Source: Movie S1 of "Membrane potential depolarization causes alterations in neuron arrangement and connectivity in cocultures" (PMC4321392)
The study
The authors grow embryonic day 18 rat cortical neurons, alone or with rat cortical astrocytes, change the cells' resting membrane potential with ivermectin (a drug that opens chloride channels), and measure how the cells are arranged and connected.

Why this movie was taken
It is a live functional test of groups of neurons ("neural assemblies") in cultures given ivermectin for 24 h. Cells were loaded with 2 µmol/L Fluo4-AM, a calcium dye that is brighter when calcium rises; shown in greyscale, one panel. During recording, thapsigargin (20 µmol/L) was applied on the left side of the dish; the moment is not given. The paper calls it an opener of the intracellular calcium pump SERCA; it is generally known as a SERCA inhibitor that raises cytosolic calcium. The culture is probably a 3-week neuron-astrocyte coculture (1 µmol/L ivermectin), but the caption does not say so. The dye does not distinguish neurons from astrocytes. N = 3. No untreated control is shown. Frame interval and scale not stated; only about 69 of 1039 frames are distinct.

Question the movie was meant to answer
Does the calcium signal change after thapsigargin is added, and if so, where and in what spatial pattern across the cells and cell groups?

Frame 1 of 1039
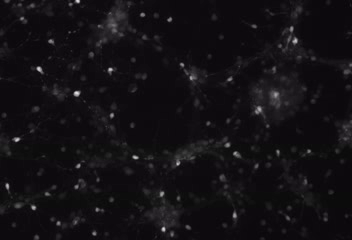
The culture has organised itself into a network: clusters of cell bodies joined by bundles of processes, with many single cells scattered between them. Rounded, bright somata that send out thin, sometimes beaded processes are probably neurons, while the broad, hazy patches are probably aggregates in which neurons sit on or among astrocytes; Fluo4 cannot tell the two apart.

Cells like these normally hold cytosolic calcium near 100 nM by pumping it out across the plasma membrane and, through SERCA, into the endoplasmic reticulum. Thapsigargin is known to block SERCA, so the store's constant leak is no longer recaptured, cytosolic calcium climbs, and the emptied store can open calcium entry channels at the surface. Adding it at one side asks which cells respond, and whether the rise follows the drug's diffusion or travels through connected cells by synapses, gap junctions or released ATP.

At this moment most cells look to be at low calcium: the clusters and connecting bundles are dim, and only scattered somata stand out, including a few within and beside the large round cluster. Those may hold more calcium or simply more dye, since Fluo4 is not ratiometric. A single frame cannot show whether they are firing, and nothing yet reveals a drug response, so this serves as a provisional baseline.

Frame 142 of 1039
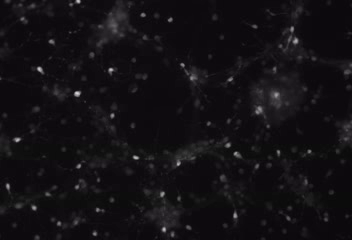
The network stays at rest over this interval, with one exception. No cluster or connecting bundle shows a calcium rise that outlasts frame-to-frame flicker, and the cells nearest the side where thapsigargin is added are no brighter than before. Either the drug has not been added or reached these cells, or the calcium leaking from their stores is still being cleared across the plasma membrane.

The exception is a single soma in a short row of dim cells, between the drug side and the central band. It steps up to roughly twice its earlier contrast around frame 110 and stays there, while its neighbours in the row do not change. One cell can raise its calcium spontaneously, so this is not yet a network response.

The same scattered bright somata, including those in and beside the large round cluster, stay bright throughout. That argues against their having been caught in a brief firing transient in the first frame, and fits heavier dye loading or a steadily higher calcium level. The clusters also show no shared flash of the kind synchronous bursting produces in many cortical cultures, although sparse sampling could miss short events. Ivermectin's chloride conductance might help keep neurons quiet, but without an untreated control that is a guess.

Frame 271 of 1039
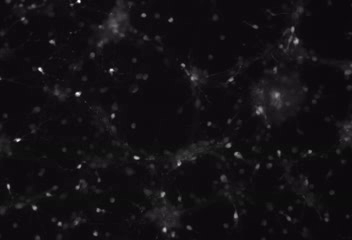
The network still shows no convincing calcium response. Up to the last moments of this interval the clusters, the connecting bundles and the many dim single cells hold the same Fluo4 level as before, so clearance across the plasma membrane and into the stores still appears to balance entry and leak.

The one late change is in already bright, probably neuronal somata toward the thapsigargin side. In the current frame alone, several show a brighter core but a smaller, crisper outline, while their dim neighbours and the nearby cluster do not rise. A cytosolic calcium increase should brighten a soma without shrinking it, so a focus shift is the likelier cause, perhaps from fluid being added on that side. If so, the drug may just be arriving, but an early rise in these few cells cannot be excluded. A response would need to persist and recruit the dim cells too.

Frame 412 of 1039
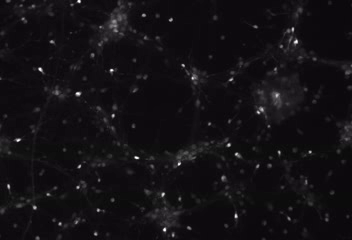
The network may now be starting to respond, most visibly on the thapsigargin side. A long, thin bundle running from the small cluster there past several single somata was invisible for most of this interval, then emerges faintly and strengthens in the last moments. That cluster brightens by about a quarter, while nearby bright somata barely change. If calcium is rising, thin processes might show it early because their high surface-to-volume ratio lets leak or entry raise calcium quickly, and the bundle could contain axons, astrocyte processes or both.

From about frame 300, cells across the culture become crisper, with individual somata resolving inside clusters and along the central bundle. This supports the previous focus explanation: a typical soma's peak rises by about 30% while its total signal stays the same, as refocusing predicts. A scattered minority does more. About fifteen of over three hundred tracked cells, chiefly on the drug side and around the central cell-free area, also gain half or more in total signal, while neighbours do not. Those are better candidates for a true calcium rise, switched on cell by cell, although refocusing may exaggerate its size.

The large round cluster's haze does not rise and most dim single cells stay dim, so no general calcium wave has begun. Continued brightening of the bundle and its cells would favour a true drug response.

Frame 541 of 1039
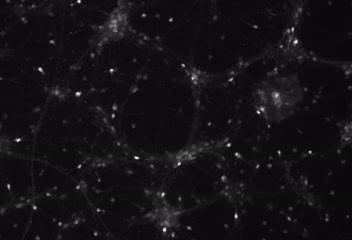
The network is now responding: cytosolic calcium is probably climbing slowly in the connected groups. The bundle on the thapsigargin side strengthens and a branching neighbour appears. Bundles framing the central cell-free area then emerge gradually, and by the current frame they link clusters across the culture. Somata in the central band and several other clusters brighten too, without swelling or blurring. The rise persists and builds, which strengthens the calcium reading over refocusing, although a focus contribution remains possible for the finest fibres.

A gradual climb without flashes fits store leak no longer recaptured by SERCA, perhaps sustained by surface calcium entry, better than synchronous firing. The early response on the drug side suggests diffusion, but no sharp front crosses the cells, so spread through connected cells remains possible.

Most isolated somata stay flat or dim slightly, and the large round cluster changes little. Bundled processes and clustered cells may therefore leak or admit more calcium, or clear it less well, though very bright somata could hide a rise if their dye is near saturation.

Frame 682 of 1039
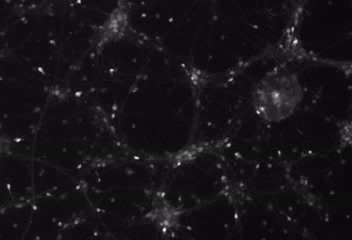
The calcium rise now involves the side of the culture far from the drug. The large round cluster, which had barely changed, brightens steadily until its dim interior and once-patchy margin form a continuous rounded mass. The bundles and small somata joining the neighbouring cluster above it strengthen over the same period, as does the cell group at the far edge. On the thapsigargin side the bundles hold or gain little, as if calcium entry and leak there are approaching a new balance with clearance across the plasma membrane.

This order, near side first and far side later, fits drug diffusion into the dish, with blocked SERCA slowly unmasking store leak. The cluster's thickness could add a delay as drug penetrates it. Its sluggishness in the last note was therefore probably lateness rather than resistance. Slow spread through coupled astrocytes could give a similar order, but no travelling front or flash appears.

The brightest isolated somata remain flat, but the dimmest ones begin to rise about as much as dim cells inside the groups. Starting brightness, and so perhaps dye near saturation, may therefore matter as much as being connected. The cell-free areas also start to glow faintly, more on the drug side: either a thin astrocyte layer there is gaining calcium, or dye is reaching the medium.

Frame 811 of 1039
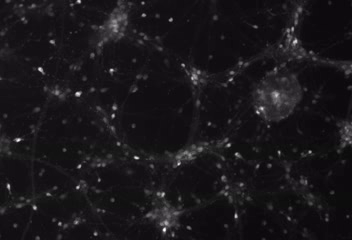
The network's calcium keeps climbing, now more slowly in most groups, and the first cells fail. The large round cluster and central band gain only about a tenth, so leak and surface entry are probably nearing balance with clearance there. In cultured cortical neurons such a maintained rise under thapsigargin depends on store-operated entry (PMC5735122), but nothing here tests that.

The drug side is not settled. The large cluster above the cell-free area and the hazy group at the culture's near edge brighten, and isolated somata there gain about a quarter, while those on the far side gain under a tenth. The group at the far edge also brightens by about a third, so distance from the drug cannot be the only thing setting the pace.

A few cells, nearly all on the drug side, do the opposite. The clearest is a bright isolated soma that loses more than half its signal from one image to the next, while the small cell touching it stays bright and sharp. Focus drift cannot dim one cell of a touching pair. Some of the other failing cells had been brightening beforehand. Such drops could mean calcium suddenly cleared, or dye escaping through a failing membrane; signal that ends below its starting level would favour dye loss. Meanwhile the cell-free areas glow more, again most on the drug side.

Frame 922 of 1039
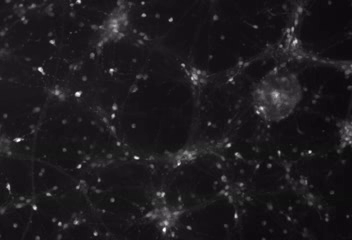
Individual cells now fail one by one, mostly in the middle of the culture and on the drug side. About thirty of nearly three hundred tracked cells lose most of their signal within one or two successive images. In the central band and the beaded chain of somata bordering the cell-free area, single cells blink out while the cells beside them stay bright and sharp. A focus shift or bleaching would dim neighbours together, so these are events in single cells.

Most of these cells had been brightening steadily, often to more than twice their starting contrast, before collapsing, and most soon fall below their starting level. Calcium pumped back out would return them only to baseline, so the better reading is that the plasma membrane gave way and Fluo4 escaped, probably because sustained calcium overload killed the cell. Detachment of the soma would look similar, and no viability dye tests it.

The very bright somata rarely fail, and the large round cluster and its bundles keep or slightly increase their signal. The glow over cell-free areas strengthens everywhere, most on the drug side. Released dye, fluorescing in calcium-rich medium, could contribute, as could an underlying astrocyte layer. No flash or wave accompanies the losses, so cells reach failure at their own times rather than by synchronous firing.

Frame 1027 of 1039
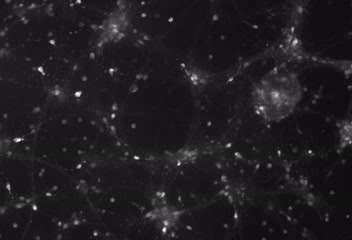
Cell failure continues and now reaches the far side. About forty more cells lose their signal abruptly: along the central band, between it and the large round cluster, in the small cluster at the upper end of the bundle, and among scattered somata. The early losses were almost all on the drug side, the next wave was centred on the middle of the culture, and the far side now has the largest share. This order fits thapsigargin spreading across the dish, with each cell failing after its own period of calcium overload, although no sharp front passes.

Cells beside the lost ones stay sharp, and the round cluster and most bright isolated somata hold steady or rise slightly, so uniform bleaching and focus drift do not explain the losses. Where somata vanish from a cluster, the surviving cells and fine processes stand out, and the cell-free areas are brighter than at any earlier time, again most on the drug side.

Overall, the movie fits a slow, cell-by-cell calcium rise, first seen in drug-side bundles and later across most groups, ending in the collapse of about a quarter of the tracked cells. There is no visible wave or synchronous flash. Without a control or a marked addition time, thapsigargin remains the probable rather than proven cause.

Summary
The culture is a network of cell clusters joined by bundled processes, with isolated somata between them. Its cells balance calcium leak and entry against pumping across the plasma membrane and, through SERCA, into the endoplasmic reticulum. Thapsigargin is known to block the SERCA arm, so cytosolic calcium should rise as stores leak.

From frame 1 to about 271 the network stays at baseline, apart from one soma that brightens alone. Cells then sharpen by a focus shift up to about 411, while a drug-side bundle, a small cluster and about fifteen single cells gain real signal. By 541, bundles around the central cell-free area and several clusters have strengthened, without further sharpening. By 682 the large round cluster on the far side joins, and most groups go on rising slowly. From about 740 single cells collapse abruptly, at first on the drug side, then mostly in the middle (812–922), then also on the far side (922–1027). The glow over cell-free areas rises throughout the second half, most on the drug side. Real durations are unknown.

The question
Yes, the signal changes, but its link to the drug is not proven. Fluo4 rises slowly in bundles, clusters and initially dim somata: drug side first (412), then the middle (541) and the far round cluster (682), with a further drug-side rise by 811. The brightest somata stay nearly flat. Single cells vary so much that their rise times overall do not follow distance from the drug. No front or synchronous flash is visible, though brief events could be missed. About a quarter of the tracked cells then lose their signal one at a time, and this loss does move broadly from the drug side to the far side.

Addition time is unmarked and there is no vehicle control. Early focus change overlaps the first rise, and an ivermectin effect cannot be judged without untreated cells.

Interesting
1. Many cells brighten steadily, then vanish within one or two images while their neighbours stay sharp, most ending below their starting signal (811 versus 1027). Membrane failure with dye escape after calcium overload fits best; detachment is possible. Sure of the pattern, moderately sure of the cause. Test with propidium iodide, calcium-free medium, store-operated entry blockers, a lower dose and vehicle.

2. Initially dim cells brighten and are the ones that most often collapse, whether isolated or grouped, while the brightest somata do neither (142 versus 1027). Bright cells may be near dye saturation, already unhealthy, or better at buffering calcium. Moderately sure of the pattern, unsure of the cause. Test with a ratiometric or low-affinity dye, neuron and astrocyte markers and a viability dye.

3. The cell-free areas brighten gradually, most on the drug side, starting before most cells collapse (541 versus 1027). An unseen astrocyte layer may be gaining calcium, or dye may be leaking into the medium; scattered light from brighter cells could add to it. Low confidence. Test by exchanging the medium, measuring extracellular dye and staining astrocytes.

